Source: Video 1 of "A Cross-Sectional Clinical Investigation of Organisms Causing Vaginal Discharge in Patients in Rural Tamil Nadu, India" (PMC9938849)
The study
The authors examined 175 women with abnormal vaginal discharge at a rural health centre (pregnant and menopausal women were excluded). Three swabs were taken from the upper posterior fornix of the vagina: one for a wet mount, one for Gram staining, and one for a potassium hydroxide mount to look for Candida. The aim was to find the cause of the discharge with simple microscopy.

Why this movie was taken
It belongs to the wet mount part of the methods, the test used to check for the protozoan Trichomonas vaginalis. A drop of discharge is mixed with a drop of normal saline on a glass slide, covered with a coverslip and viewed immediately at 10X magnification. The methods for this preparation mention no stain or fluorescent marker. There is a single view, with no labels, clock or scale bar in the first and last frames. The frame interval, real duration and patient details are not given.

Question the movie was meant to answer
Does anything in the fresh, unstained sample move by itself, and if so, what kind of movement is it?

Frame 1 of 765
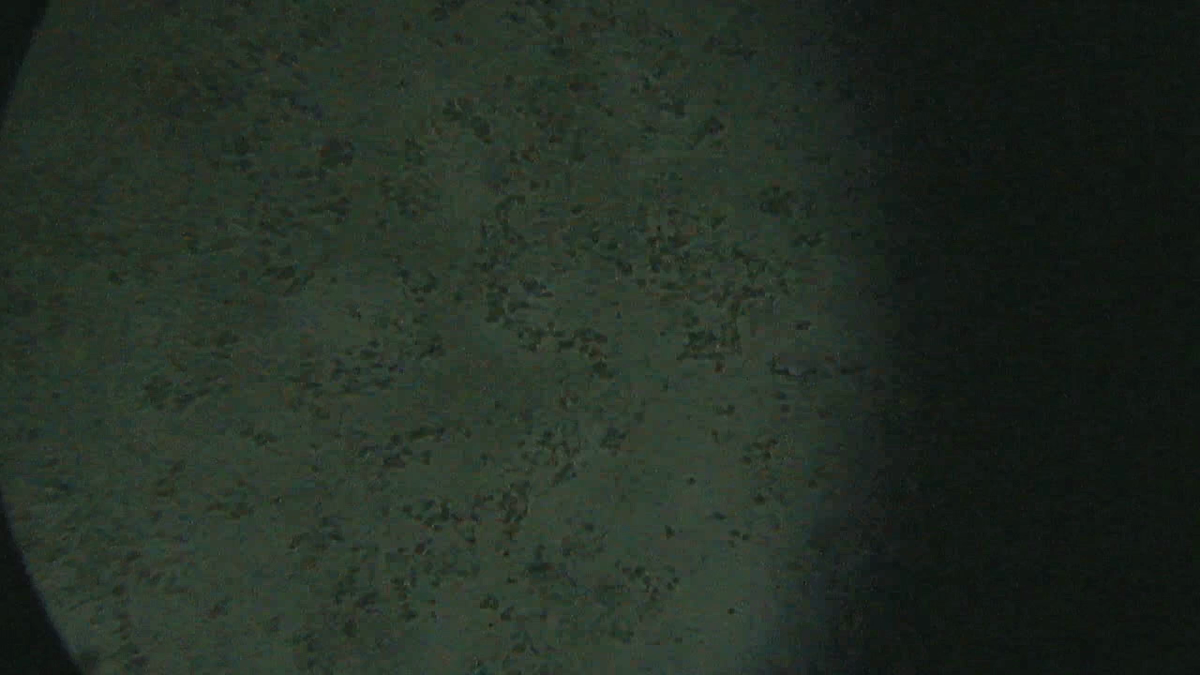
The sample is fresh vaginal discharge, a fluid of shed squamous epithelial cells, mucus, bacteria and, during inflammation, neutrophils. In a healthy vagina of reproductive age, oestrogen loads the epithelium with glycogen, and lactobacilli turn its breakdown products into lactic acid, holding the pH low. Trichomonas vaginalis disturbs this: it attaches to and damages the epithelium, feeds on bacteria and host cells, and draws in neutrophils. Isotonic saline dilutes the discharge while keeping cells intact, so a live parasite can keep beating its four free anterior flagella and the fifth, which runs along its undulating membrane. That beating gives a jerky, tumbling path, whereas host cells lack flagella and should only drift with the fluid or jiggle passively.

At the start, the discharge is rich in cells: many small bodies of similar size lie singly, in clumps and in short chains, with clearer fluid between them. Such numbers would fit an inflammatory exudate, so many are probably neutrophils, but trichomonads are close to them in size, and unstained at this magnification no nuclei or flagella can be resolved. Broad, flat epithelial cells are not clearly recognisable either. Shape therefore cannot identify the parasite here; the test is whether single bodies move independently of their neighbours, which one frame cannot show.

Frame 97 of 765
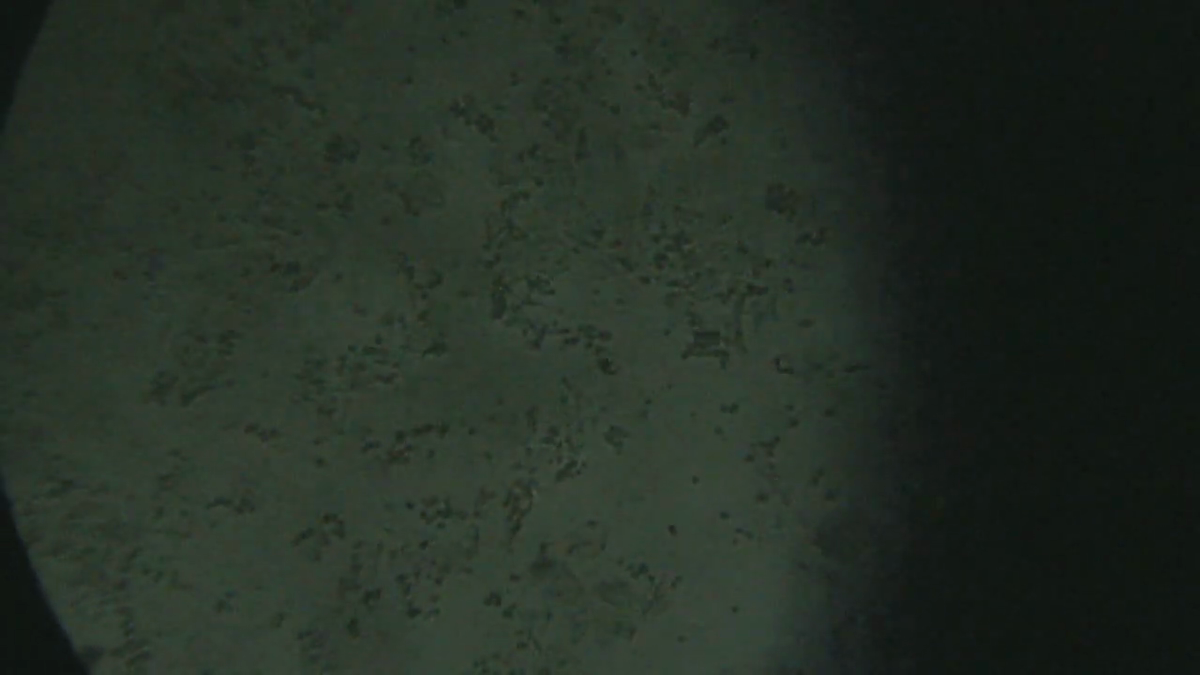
Most cells in the discharge stay put, but one small cell near the shaded edge now moves by itself through the clearer fluid. It glides along the edge, passes over or under a stationary single cell so that the two look like one, and comes out on the far side. The 'stationary pair' seen there is one fixed cell and this traveller. It covers about four body widths, while isolated neighbours keep their places to within a fraction of a width, so neither the slight shift the whole field shares nor an appearance through focus explains it. A flagellate such as a trichomonad fits best. Weak local flow carrying one loose cell is still possible.

Farther from the shade, another cell rocks beside a fixed neighbour without leaving it, as an attached parasite with beating flagella might. The flagella themselves cannot be resolved.

The clumps and chains keep their outlines, probably held by mucus and cell-to-cell adhesion. Broad, pale outlines are faintly visible among and beneath some clusters and are probably shed squamous cells.

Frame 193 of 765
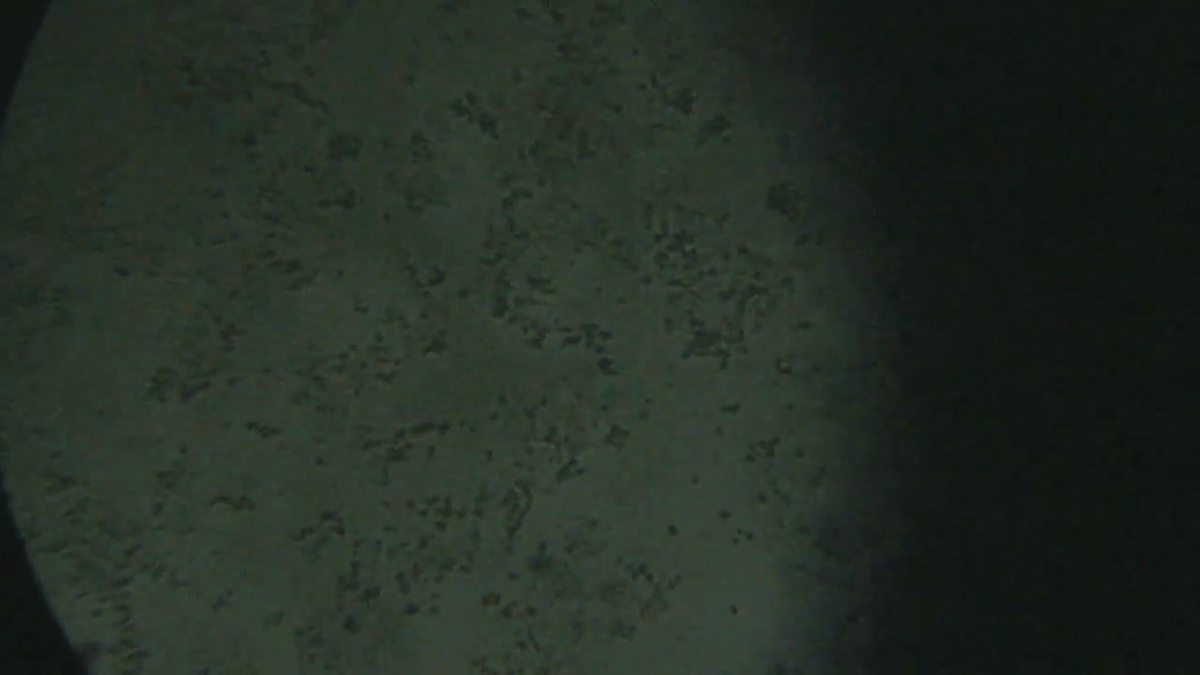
The small cell near the shaded edge keeps travelling through the discharge, at about the same pace as before, another four body widths or so. The isolated cells around it, which have no neighbours to hold them, remain where they were, so it moves against a fixed background. That steady, slightly wavering path fits a slow-swimming trichomonad. It is less easily explained by bulk flow, because a second moving cell, beside a clump far from the shade, now leaves its place in a different direction, across rather than along the field.

The cell rocking beside its fixed neighbour also keeps changing position without departing. Most other cells stay still and are probably settled or loosely stuck leukocytes; at roughly 10 micrometres such cells would show little Brownian movement.

The travelling cell dims as focus, image quality and the shade change, but it can be followed in the same line throughout. Stationary bodies may still include parasites: trichomonads lose motility as a sample cools, and adherent isolates can flatten onto a surface and crawl (PMC10434240).

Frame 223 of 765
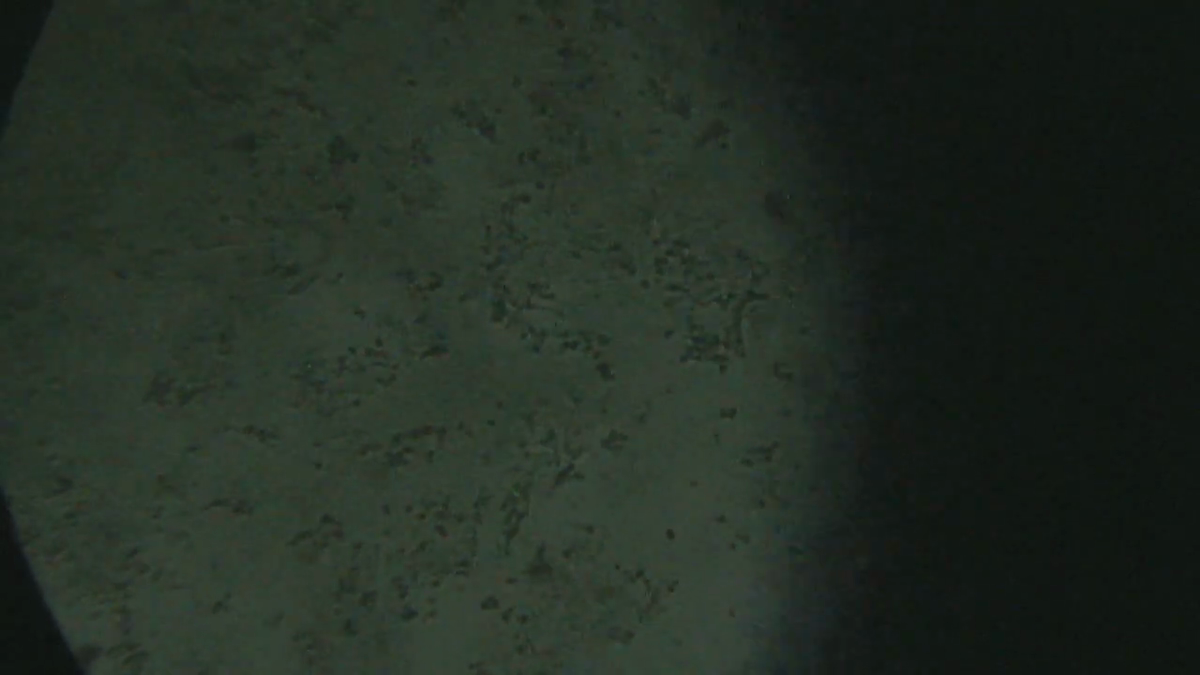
The small cell near the shaded edge goes on gliding through the discharge, covering about one more body width in this shorter interval. It moves in line with its earlier path, while the fixed cells on either side keep their spacing. Steady progress in one direction fits swimming better than the random jiggling of a loose cell.

Far from the shade, the cell that was rocking beside a fixed neighbour has swung outward from it by a body width or so. These two cells move at the same time in different directions, so saline flowing one way under the coverslip would not account for both. Most other cells, single and clumped, stay still, so only a small minority is visibly motile.

Small bodies beside the shaded edge fade as the shade creeps inward, so their loss is not evidence that they swam away. A pale, curved border beside one cell cluster now stands out more clearly. It is probably the folded or raised margin of a shed squamous cell with smaller cells stuck to it, though a strand of mucus could look similar.

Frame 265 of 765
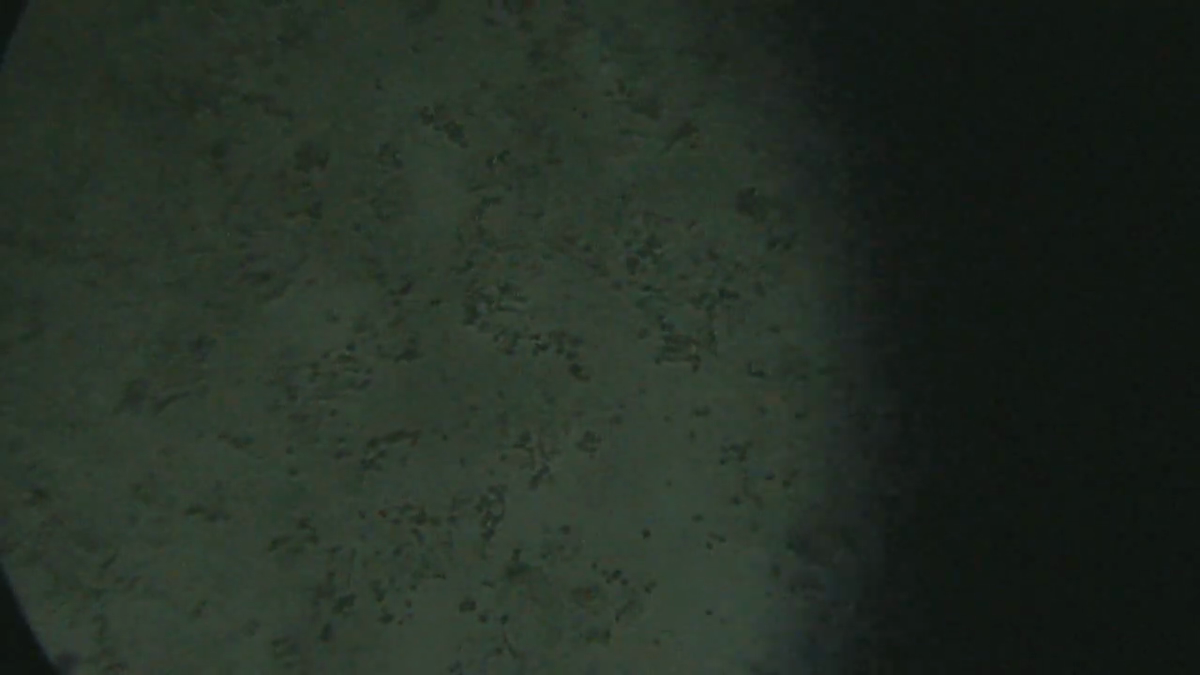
The discharge holds its arrangement apart from a few self-moving cells. Singles, chains and clumps all shift together by about the same amount, and the rim of the microscope field shifts with them, so that shared movement comes from the camera. Once it is allowed for, the small cell near the shaded edge has still advanced nearly two body widths along the edge, while isolated cells nearby keep their spacing. A trichomonad swimming slowly among settled leukocytes would look like this.

The cell that swung away from its fixed neighbour, far from the shade, is at about its farthest from it. The cell that crossed the field beside a clump now stays near that clump and shifts about in place. Neither follows the traveller's direction.

A few bodies appear beside the shaded edge as the shade draws back, so they were uncovered and did not swim in. The pale curved border I took for a folded squamous margin is now hardly visible although its cluster remains, which weakens that reading; focus or compression may have made it.

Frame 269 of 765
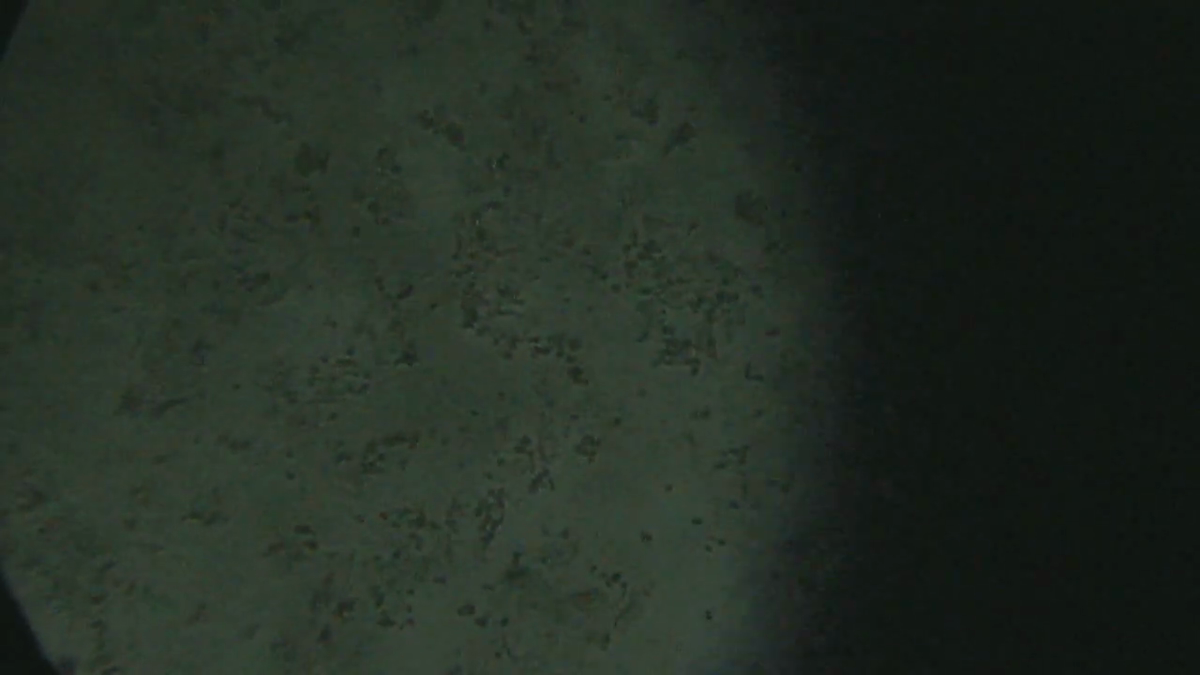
The discharge does not visibly change over these four frames, which are too few to test motility. The separate cells in the clearer fluid keep the same spacing, and none makes a jerk or turn of about a body length. At its earlier pace, the cell travelling near the shaded edge would cover only about a quarter of a body width here, which is close to what can be measured. The absence of a sudden jump does tell us that its movement is a slow glide, not quick darting.

One faint single cell in the clear fluid becomes more distinct without shifting, probably through focus or compression. Cells beside the shaded edge fade as the shade advances over them, so they did not swim away.

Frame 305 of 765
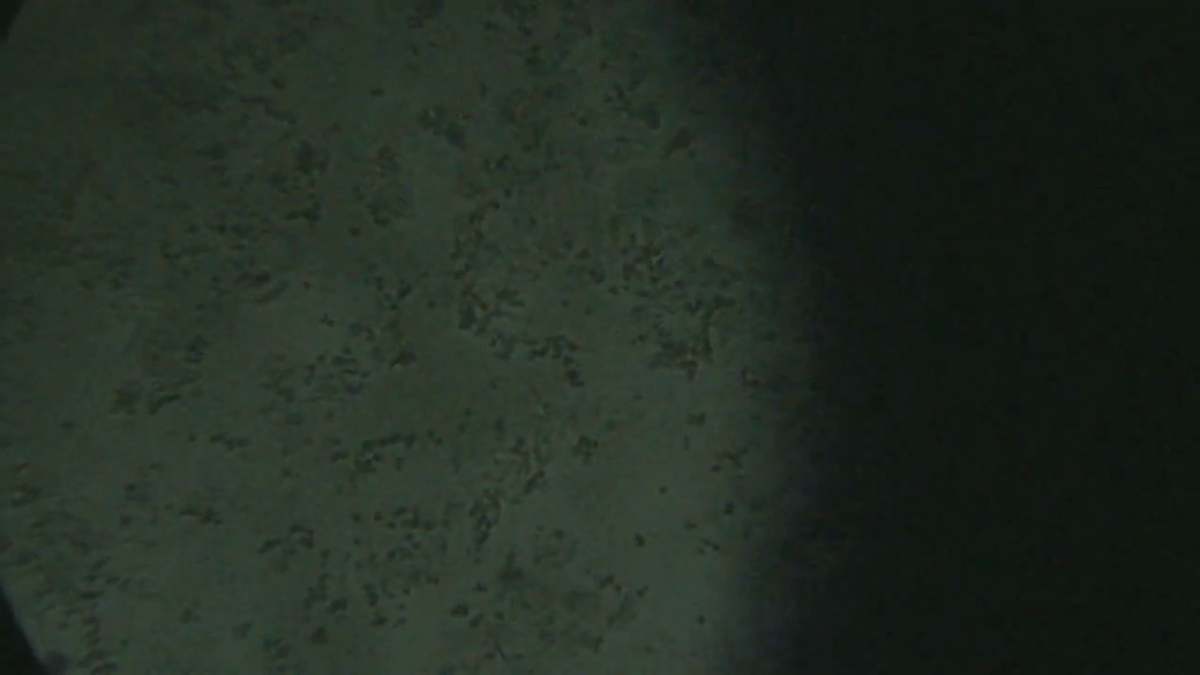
The small cell near the shaded edge now turns as it travels, curving away from the shade toward the clearer fluid and covering nearly three body widths. The well-separated single cells around it keep their pattern, apart from a small displacement shared with the clumps and the field rim, which is camera movement. A change of course past fixed neighbours is more typical of a swimming cell than of one drifting in steady flow, so a trichomonad becomes likelier, although eddies between clumps could also bend a path.

Far from the shade, the cell that had swung outward now moves back toward its fixed neighbour. Going out and returning argues against passive drift, and would suit a parasite loosely attached to a host cell or mucus.

The large clump near the shaded edge holds together, as expected if mucus or an underlying squamous cell binds its cells. A rounded, dark body or tight cluster beside that clump stays in place until the shade covers it.

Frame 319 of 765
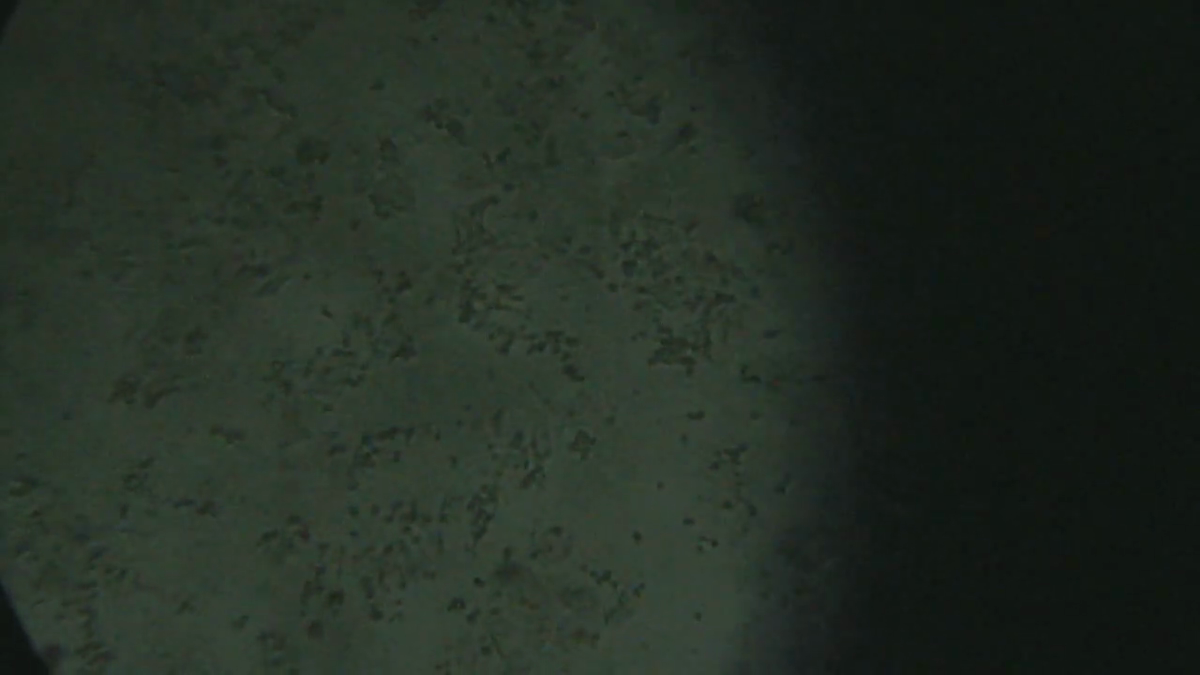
The travelling cell now arrives beside a stationary single cell near the shaded edge, after about one more body width of movement. It was faint while the shade covered it, so it seems to appear from nowhere, but its position continues the earlier curved path. It therefore came by its own movement, and the shade explains only its brief dimness. The stationary neighbour has not moved.

The rounded dark body or tight cluster beside the large clump is useful as a comparison: the shade that covered it has drawn back, and it lies in the same place relative to the clump. It is probably a knot of leukocytes bound in mucus, or a rounded cell stuck to the glass. Most single cells also keep their spacing, apart from a small shift shared by the whole field, so the motile cells remain a small minority.

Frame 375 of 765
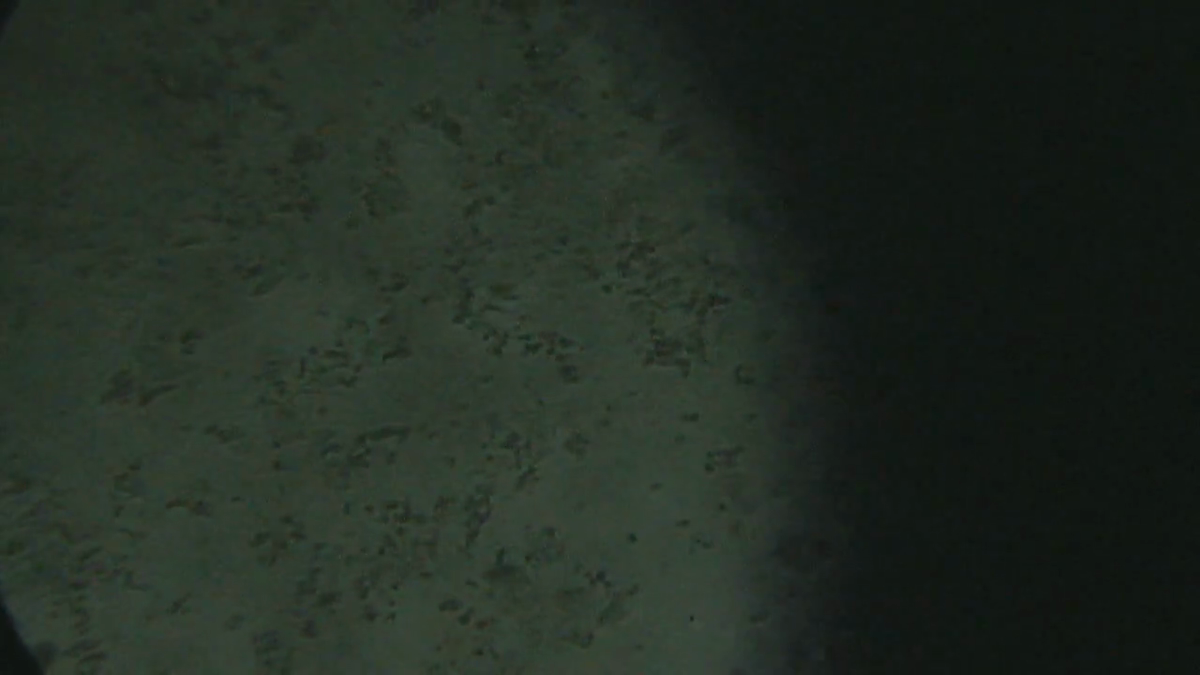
The small moving cell continues past its stationary neighbour near the shaded edge, travelling a little over two body widths through the clearer fluid and farther from the shade. The neighbour and other isolated cells keep the same pattern throughout, so this is independent movement on a still background. The cell now has a history of steady travel, a turn and onward travel, which fits a slow trichomonad better than a leukocyte shifted by local fluid.

Far from the shade, the loosely attached cell is back close to its fixed neighbour and moves little. The other cell, beside its clump, continues to shift about within a couple of body widths.

A broader dark patch near the shaded edge becomes clearer and then dims again without moving. It is much larger than the single cells, so it is probably a squamous cell or a mucus-bound cell mass, not one trichomonad; the shifting shade explains its changing visibility.

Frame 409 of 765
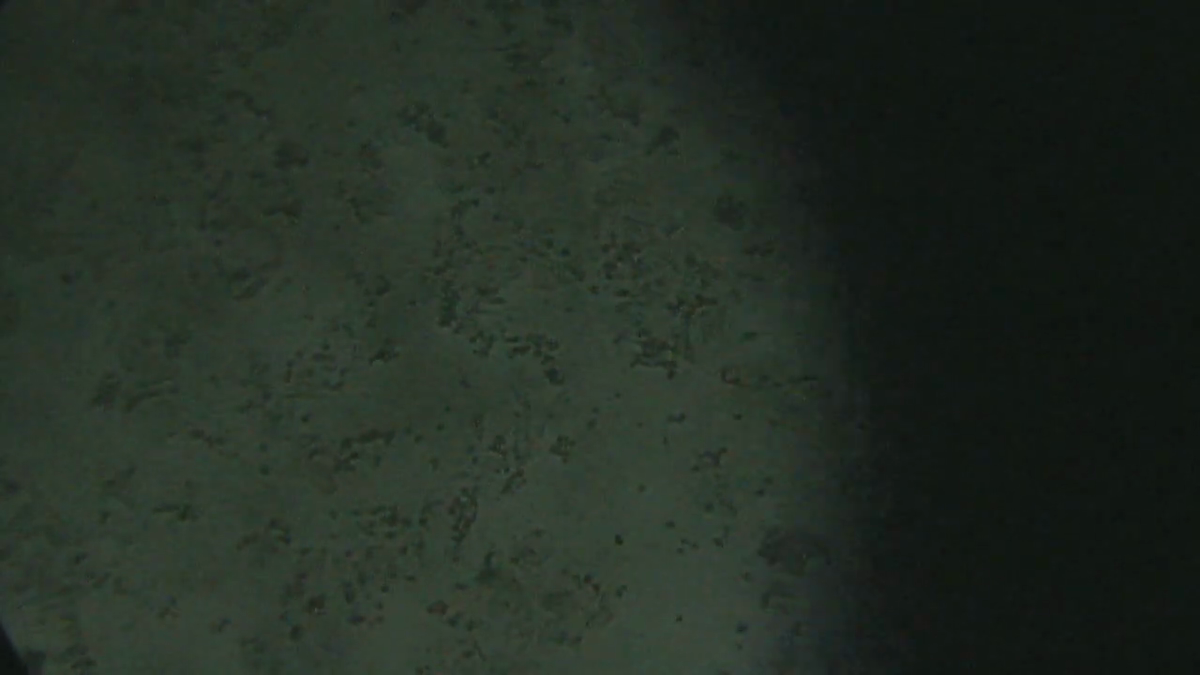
The small moving cell near the shaded edge continues its glide, about two body widths farther, curving away from the shade and toward a stationary pair of cells. The singles around it keep their spacing, so camera movement and bulk flow across the group do not explain it. Its path is continuous, which makes a swimming trichomonad a better explanation than one cell fading while another comes into focus. It still shows no visible flagella.

A thin, beaded strand also shows beside a fixed cell as the shade draws back. Its intermittent uncovering argues against growth; it is probably mucus or a row of adherent cells, although a Candida pseudohypha could look similar. The broad patch nearby looks more textured now, which fits a squamous cell carrying smaller cells or debris, but a mucus-bound mass remains possible.

